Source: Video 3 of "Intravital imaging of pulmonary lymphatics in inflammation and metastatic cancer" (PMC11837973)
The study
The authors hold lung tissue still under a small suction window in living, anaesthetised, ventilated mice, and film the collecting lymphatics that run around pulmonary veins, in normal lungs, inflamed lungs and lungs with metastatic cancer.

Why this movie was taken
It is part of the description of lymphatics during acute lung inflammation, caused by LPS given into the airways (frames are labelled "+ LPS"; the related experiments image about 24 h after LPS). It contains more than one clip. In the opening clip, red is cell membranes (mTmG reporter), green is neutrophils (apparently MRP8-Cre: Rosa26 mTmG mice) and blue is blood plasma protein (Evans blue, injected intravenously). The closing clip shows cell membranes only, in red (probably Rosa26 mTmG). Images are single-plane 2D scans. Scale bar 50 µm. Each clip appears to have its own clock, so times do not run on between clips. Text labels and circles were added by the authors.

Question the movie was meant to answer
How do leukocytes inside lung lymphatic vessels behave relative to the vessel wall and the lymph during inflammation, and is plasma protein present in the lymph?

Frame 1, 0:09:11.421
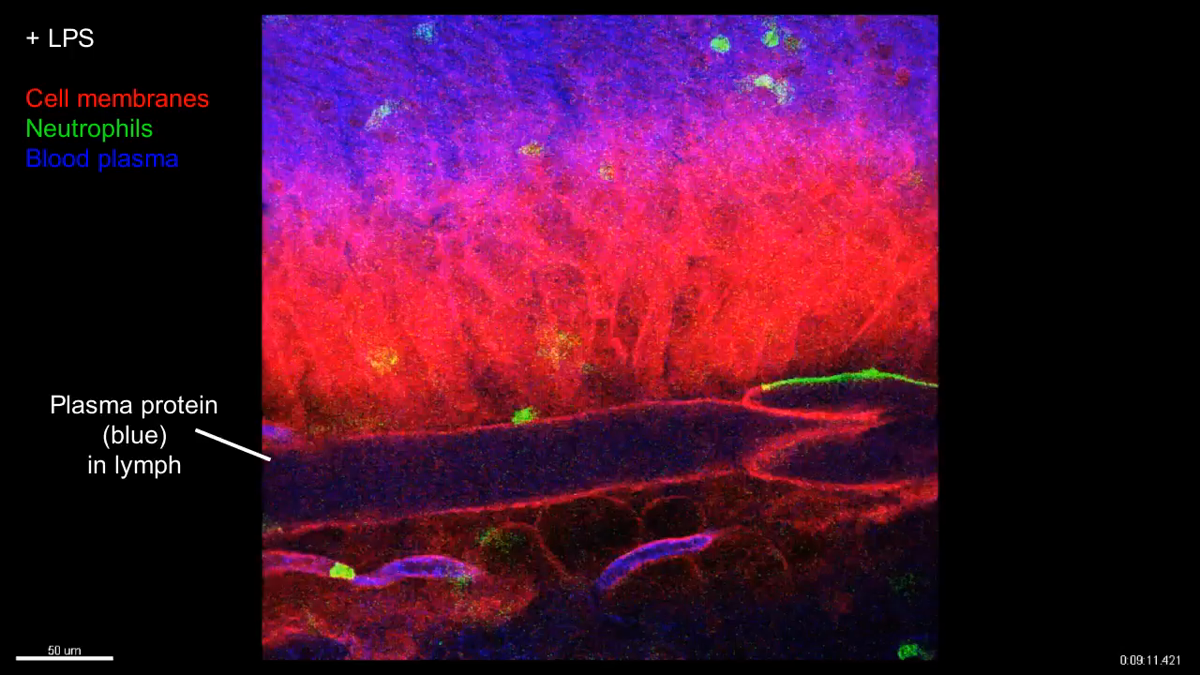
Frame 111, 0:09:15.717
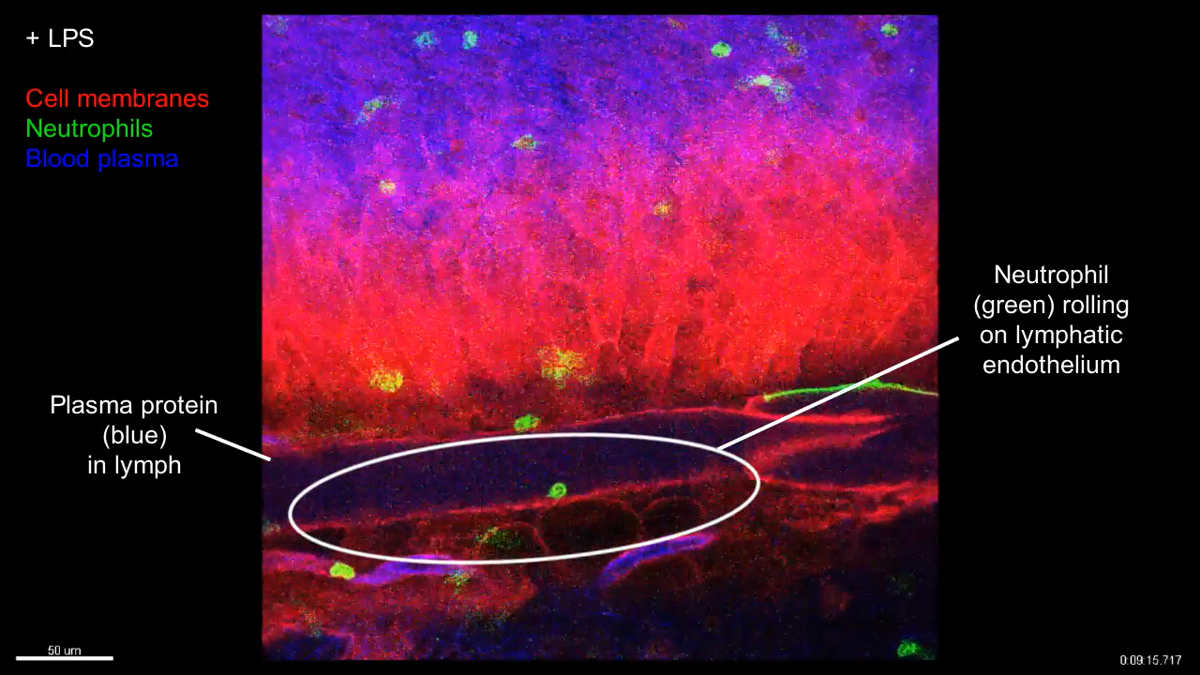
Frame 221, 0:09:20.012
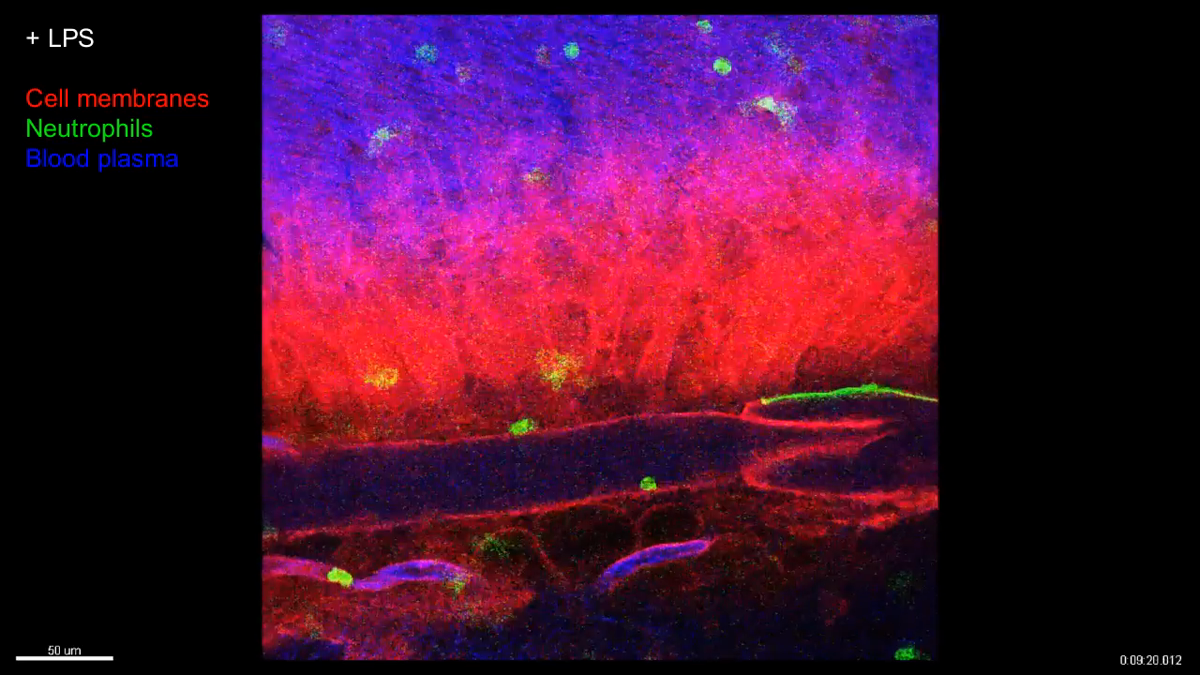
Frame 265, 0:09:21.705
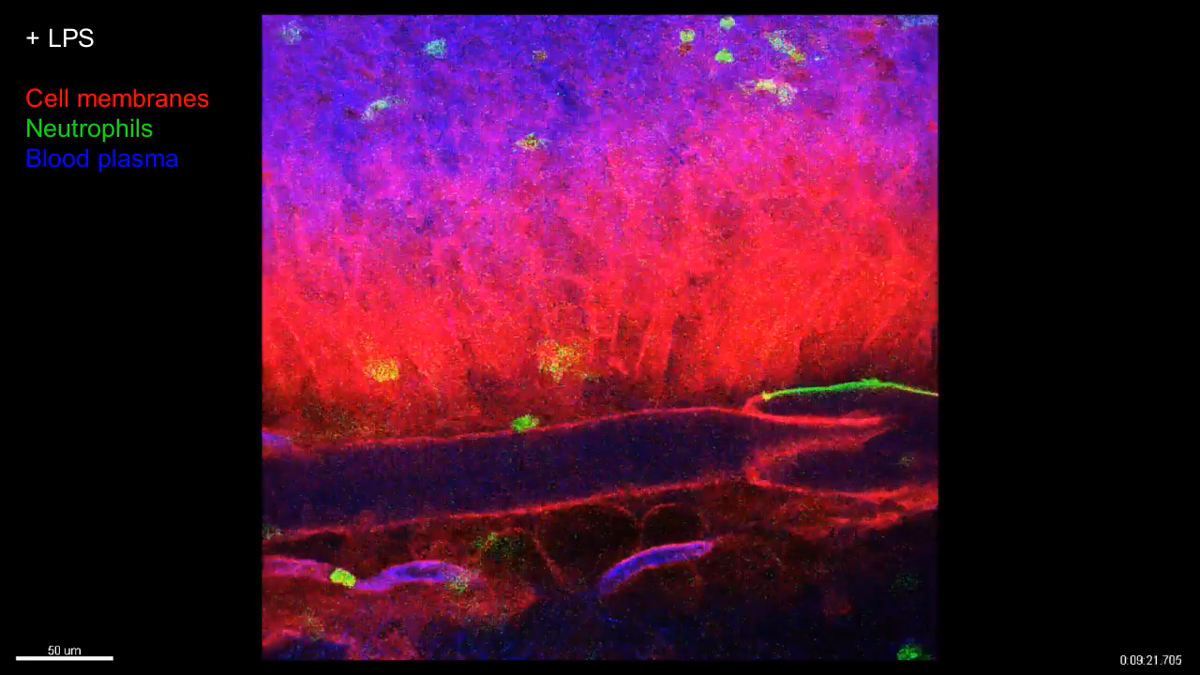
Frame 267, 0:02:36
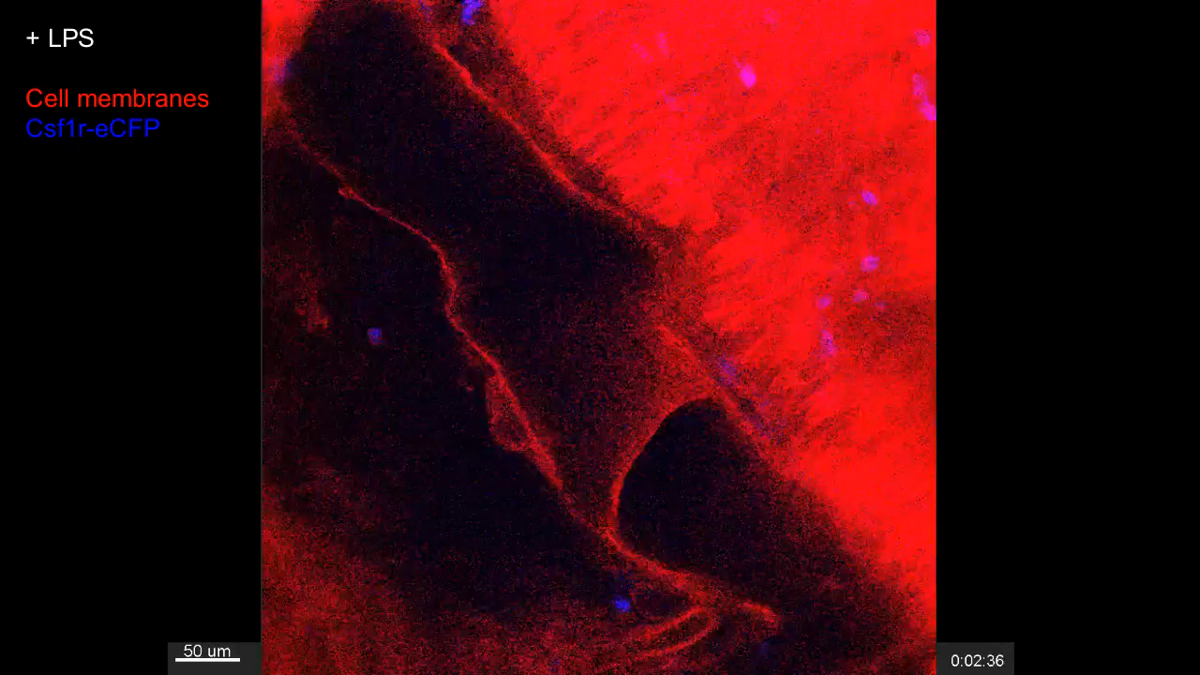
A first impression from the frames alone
A neutrophil ratchets both ways along the wall, then is swept backward once it lifts off. The neutrophil gains about 45 µm in 4.3 s by forward steps and smaller backward slips in a cycle of about 0.6 s. It then lifts 15-20 µm into the lumen and is carried about 35 µm backward in roughly 0.13 s. Classical rolling is described in mostly one-way blood flow, whereas a leukocyte rolling in reversing lymph would load its bonds from both sides. The larger displacement after lift-off suggests the wall restrained it. Slow near-wall flow explains part of the same pattern, and no rotation or bond is visible.

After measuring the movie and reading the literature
Lymph neutrophil lags back-and-forth flow at the wall
In one inflamed mouse lung lymphatic, one neutrophil touching the wall crept forward for six seconds with small backward slips while one free cell in the same back-and-forth lymph moved much further, but sticking could not be separated firmly from slow flow at the wall.

The decisive tests, inert beads and adhesion blockade, cannot be run on this movie. What can be tested is whether the neutrophil lags a free cell in the same lymph, and the answer is yes, though not cleanly enough to prove sticking. Everything below concerns one neutrophil and one free cell.

Lymph in this inflamed vessel reverses. A leukocyte in mid-lumen was carried 60 µm upstream in one 0.13 s scan and 119 µm downstream in another. The paper already plots such swings for free cells with the ventilator on (Fig. 2G).

The neutrophil labelled as rolling arrives free, in steps of tens of micrometres either way, then stays near contact with the wall for six seconds. After correction for tissue motion it gains 64 µm, from 96 µm forward and 32 µm backward, and barely moves for about one second. It then rises to 11-12 µm and is swept back 33.5 µm in one scan. The first reader's backward jump is right. The lift was overstated (5-7 µm, not 15-20), and the 0.6 s cycle belongs to the tissue; the cell's steps only correlate with it (r = -0.50). No ratchet mechanism is seen.

The free cell, which the first reader did not use, shares ten intervals with the neutrophil. They move the same way in 8 of 10. The neutrophil covers 0.07 of the free cell's net distance, but the last two intervals cross the valve, where the free cell may accelerate. Without them the figure is 0.12, and the fitted slope is 0.09 with a 95% interval of 0.03-0.23. A free sphere should reach 0.26-0.48 for most plausible sizes, or 0.13-0.18 if the cell is larger or almost touching; allowing for a slanted wall gives 0.18-0.32. The vessel looks narrower than LPS vessels in Fig. S2, so an off-centre section is possible. Of seven larger intervals five fall below 0.13, but only three of five before the valve and one of two backward. That backward one is striking: 1.9 µm against 60 µm.

I put intermittent attachment or snagging at about 0.55 and plain slow near-wall flow at about 0.4. Bonds, rotation and molecules are untested. Lymph speed at lift-off is unknown.

No second wall-hugging neutrophil appeared in the windows of two other movies inspected; a monocyte in this movie steps both ways too widely to help.

The source states rolling in one sentence. Earlier work shows neutrophils crawling in lymphatics about 100 times slower (PMC5347029). What is added is a modest measurement: a wall cell lagging a free cell in reversing lymph.

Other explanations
1. Slow near-wall flow with no attachment (about 0.4). For: 8 of 10 intervals share the tracer's direction; 2 of 5 larger pre-valve ratios fit; confidence interval overlaps the model's low end. Against: 5 of 7 larger intervals lie below it, including -1.9 against -60 µm.
2. Snagging on a rough wall or glycocalyx instead of receptors: cannot be separated from adhesion; included in the 0.55 as restraint of unknown kind.
3. Tissue motion read as slips (less than 0.03 for the whole pattern). Slips of 3-6 µm survive correction with a 0.56 µm residual; the smallest may be residual.
4. Active crawling (less than 0.02): 8-15 µm/s here, against 4-6 µm/min for lymphatic neutrophils (PMC5347029).
5. A different cell in the final backward jump (about 0.05): similar size and brightness across frames 227-233; it leaves the plane afterwards.

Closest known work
PMC11837973 (source, opened): nearest. Reports rolling in this very clip and plots reversing free-cell tracks. Left as new: the wall cell's measured two-way steps and its comparison with a free cell.
PMC11430110 (preprint, opened): same rolling sentence.
PMC5347029 (opened): neutrophils firmly attached and crawling in cremaster lymphatics at 4-6 µm/min via ICAM-1/MAC-1. Differs: crawling, about 100 times slower, another tissue.
PMC6426755 (opened, review): crawling in initial lymphatics; in collectors cells are thought to be carried passively.
PMC6440485 and PMC10503216 (search results only): arrest of DCs and T cells in skin lymphatics; neutrophil crawling against flow.

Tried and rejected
- Firm claim of restraint in both directions: withdrawn, only 1 of 2 larger backward intervals supports it at the strict threshold.
- Net ratio 0.07 as the headline: replaced by 0.12 before the valve.
- A 0.6 s cycle in the cell: found in tissue, not in cell steps.
- Automatic tracer detection: most hits were vessel wall; only the mid-lumen blob was kept.
- A second example in v1 and v4: none in the windows inspected.
- Monocyte in clip 2: steps both ways (about 15-30 µm per 0.26 s), but the wall buckles and only every second frame was available.
- Following the cell after lift-off: green spots at frames 251 and 265 cannot be linked to it.

